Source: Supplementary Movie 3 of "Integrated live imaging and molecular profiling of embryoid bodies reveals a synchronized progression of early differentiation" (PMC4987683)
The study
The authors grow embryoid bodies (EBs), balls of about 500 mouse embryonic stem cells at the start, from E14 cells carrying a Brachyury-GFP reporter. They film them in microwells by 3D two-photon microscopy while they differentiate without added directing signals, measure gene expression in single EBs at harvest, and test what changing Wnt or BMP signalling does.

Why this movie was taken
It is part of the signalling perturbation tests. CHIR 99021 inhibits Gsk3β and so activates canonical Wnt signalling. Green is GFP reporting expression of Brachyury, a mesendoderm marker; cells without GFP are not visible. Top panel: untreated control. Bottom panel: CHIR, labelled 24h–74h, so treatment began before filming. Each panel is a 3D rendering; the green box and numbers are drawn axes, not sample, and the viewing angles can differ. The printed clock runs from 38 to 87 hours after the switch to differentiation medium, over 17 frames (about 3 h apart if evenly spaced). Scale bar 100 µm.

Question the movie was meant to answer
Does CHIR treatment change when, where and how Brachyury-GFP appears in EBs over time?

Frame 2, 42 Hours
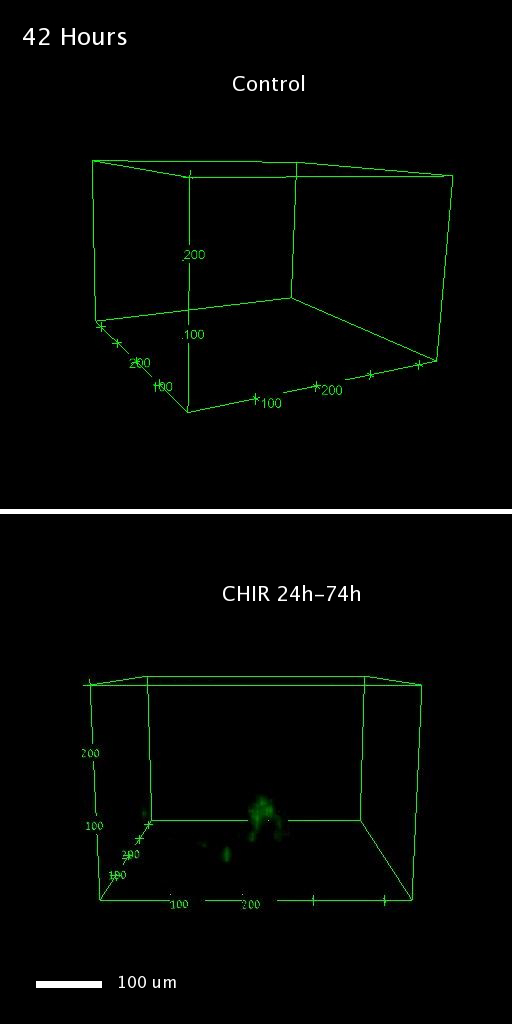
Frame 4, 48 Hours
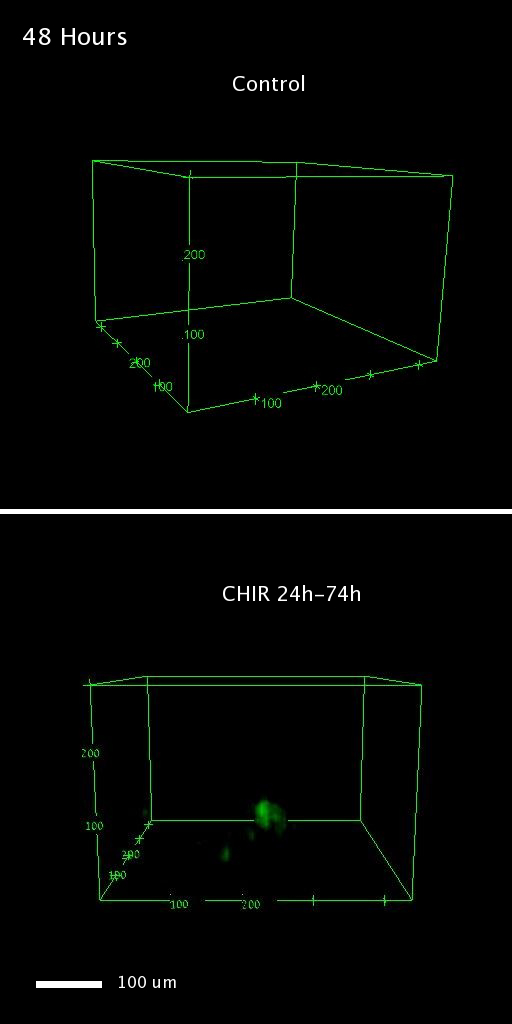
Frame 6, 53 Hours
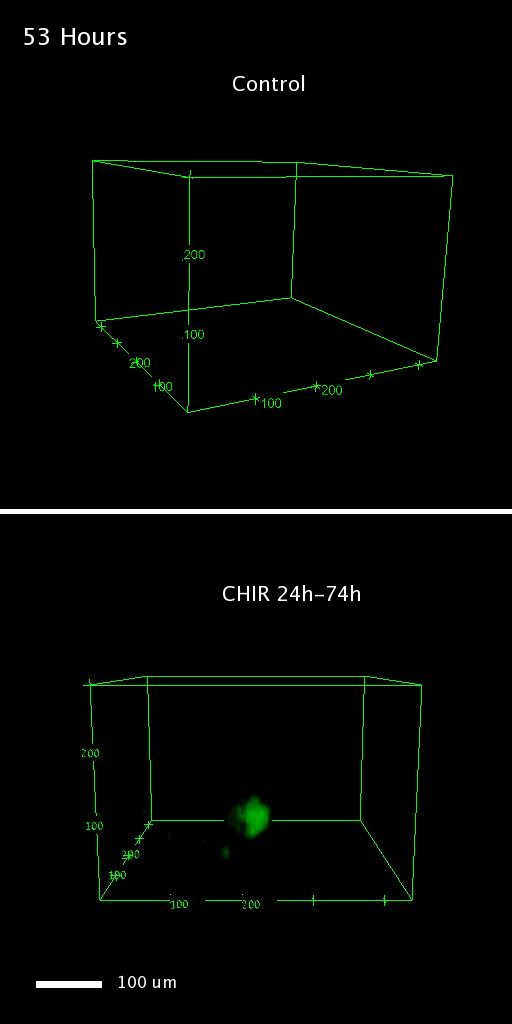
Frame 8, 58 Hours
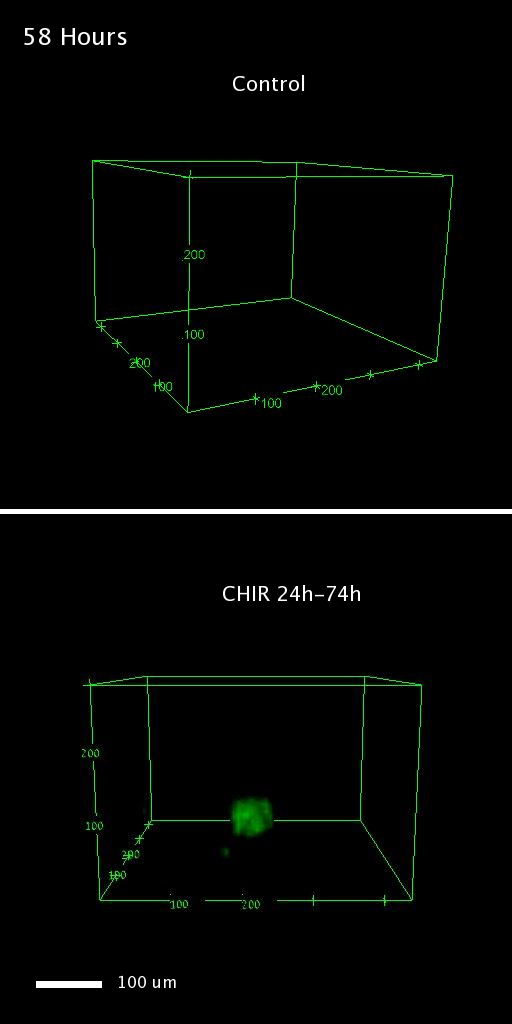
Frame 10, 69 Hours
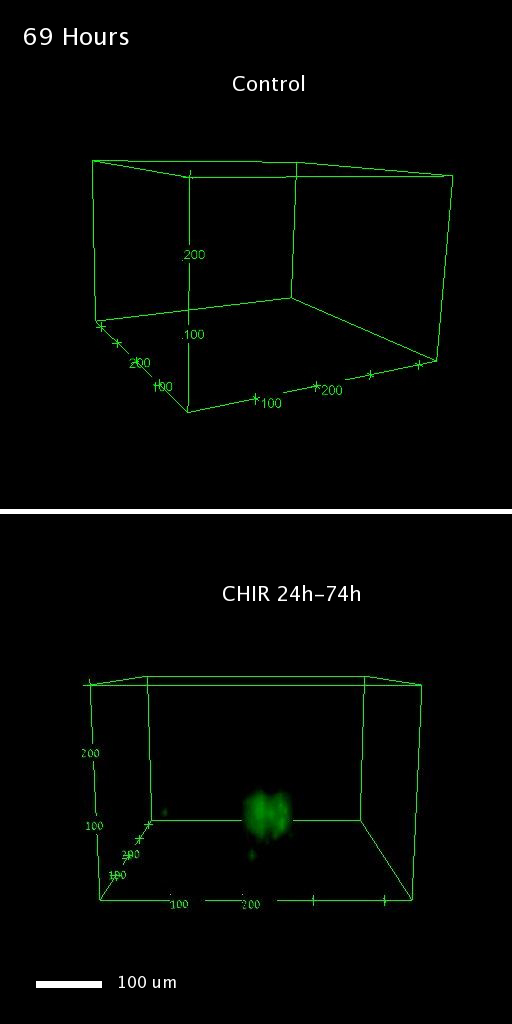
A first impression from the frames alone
A drug given to the whole body switches Brachyury on in one compact group that brightens in place. Seen: by 42 h, GFP is in one cluster about 50 µm across plus weak spots. The cluster brightens strongly by 53 h with little widening, then reaches only about 75 µm by 69 h, while the control stays silent. Known: CHIR bypasses Wnt ligand, so a Wnt source is not needed to localise the response. Inference: something other than Wnt ligand restricts expression in space, such as a patch of cells that left naive pluripotency first, a local Nodal/BMP niche, or drug access. This resembles breaking symmetry without a localised Wnt signal. Growth by division could account for much of the later widening.

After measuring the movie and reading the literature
Glowing patch may be most of the body
In the single drug-treated ball of stem cells filmed here, a compact group of glowing cells first brightens and then grows, but the film shows no outline of the ball, and the paper's other treated balls are small and glow through much of their volume, so the group need not be a restricted patch.

What cannot be tested comes first: the film has one CHIR body, no outline of it and no nuclear marker, so it cannot show whether the glowing group is a patch or most of the body.

What is seen is sound. In the CHIR body (1 of 1) one main GFP group is present by 42 h, and the control (1 of 1) is dark to 69 h, with the same threshold finding it from 72 h. The group's mean brightness rises 1.8-fold from 42 to 53 h. Its diameter grows only 1.15-1.22-fold in that time when the threshold follows brightness, and 1.25-1.46-fold at fixed thresholds. It then grows 1.32-1.47-fold by 69 h. 'In place' is approximate: the centroid shifts 16 px relative to a satellite spot, and a dim lobe fills beside the core by 58 h. Frame 1 is not a usable baseline.

The interpretation, that something other than Wnt ligand confines Brachyury, is not supported. The paper reports that CHIR often removed the single-point restriction, that GFP appeared throughout the EB, and that bodies stayed small. Fig. 4A shows a CHIR radius change of ~1.55 versus ~3.55 in control, with similar occupancy, in about ten bodies per group. Supplementary Fig. 6 shows, in other bodies, broad TCF/LEF signal and broad GFP at 48 h, and scattered GFP across a ~100 µm body at 41 h. My reading, inferred, is that the group is most of a small, unevenly activated body by 60-75 h (about 75%).

Several measurements go against taking it as the whole body from the start. At 42 h it measures 47 µm by the scale bar, perhaps 65 µm allowing for perspective, below the ~100 µm body in the supplement. Its diameter grows 1.83-2.23-fold to 75 h, more than the paper's average. The lobe filling by 58 h suggests partial early coverage. A true local start in this body is therefore given 25%. Growth is consistent with doubling every 10-13 h, so neither spread nor division is excluded.

A local start is not unusual: the paper states it for untreated bodies, though in my measurements of Movie 2 only 3 of 5 began with a clearly smaller spread, and this movie's own control began dispersed. Nor would confinement under uniform CHIR be new: gastruloids polarise Brachyury without a localised signal and respond globally and transiently to CHIR. What remains is a description of one compact core with untested cause. Low interest.

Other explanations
(1) True local start in part of this body, then fill-in (about 25% as a strong, single-locus version; overlaps with the best reading before 55 h). For: 42 h group smaller than a ~100 µm CHIR body, dim lobe filling, growth above the paper's average; Supp. Fig. 6B brighter on one side at 57 h in 1 body. Against: broad GFP at 41-48 h in the Supp. Fig. 6B and 6C bodies; scattered signal at 42 h here. (2) Lasting non-Wnt restriction such as a Nodal/BMP niche (about 5%). For: nothing direct; precedent in gastruloids. Against: equal occupancy in Fig. 4A, Supp. Fig. 6. (3) Uneven drug access or Wnt response (about 3%). Against: TCF/LEF reporter broad at 48 h, 1 body, different cell line. (4) Display clipping hides dim cells round the core: control background is exactly 0, so likely contributes; size of effect unknown. (5) Cell loss at 10.7 µM CHIR leaves a small remnant: compatible with small bodies and loose spots, untested.

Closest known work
Nearest: PMC4987683 (source, opened), same system and drug: early, mostly unrestricted GFP in small bodies. Left as new: only the description of one body's compact core at 42-58 h. PMC5702072 (Turner 2017, passages opened): gastruloids polarise T/Bra without a localised signal; a CHIR pulse gives a transient global response that relaxes to the original pole; 48-96 h Wnt activation abolishes polarity. Same idea as the reader's; differs in medium (source has 20% serum) and pulse. PMC11607688 (Anlas 2024, passages opened): T asymmetric by 48 h before CHIR. PMC4302915 (van den Brink 2014, passages opened): in activin plus CHIR every cell first expresses Bra, then it is lost outside the elongating region. ten Berge 2008 and Sagy 2019 (cited in those papers) not found by searches 22, 27, 29 and not read.

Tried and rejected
First threshold pass split the group at the drawn axis line; nearest-pixel fill leaked along the line at low threshold; replaced by vertical interpolation. Draft claim that 'little widening' was overstated: withdrawn after brightness-normalised thresholds. Draft claim that growth matches the paper's 1.55x: kept only for one threshold and interval, against it otherwise. Draft claim that untreated onset is always local in Movie 2: narrowed to 3 of 5 measured. This movie's own control starts dispersed (Rg 27.2 px at 77 h versus 40.1 at 87 h), not compact. Frame 1 as baseline, saturation and duplicate frames: rejected.

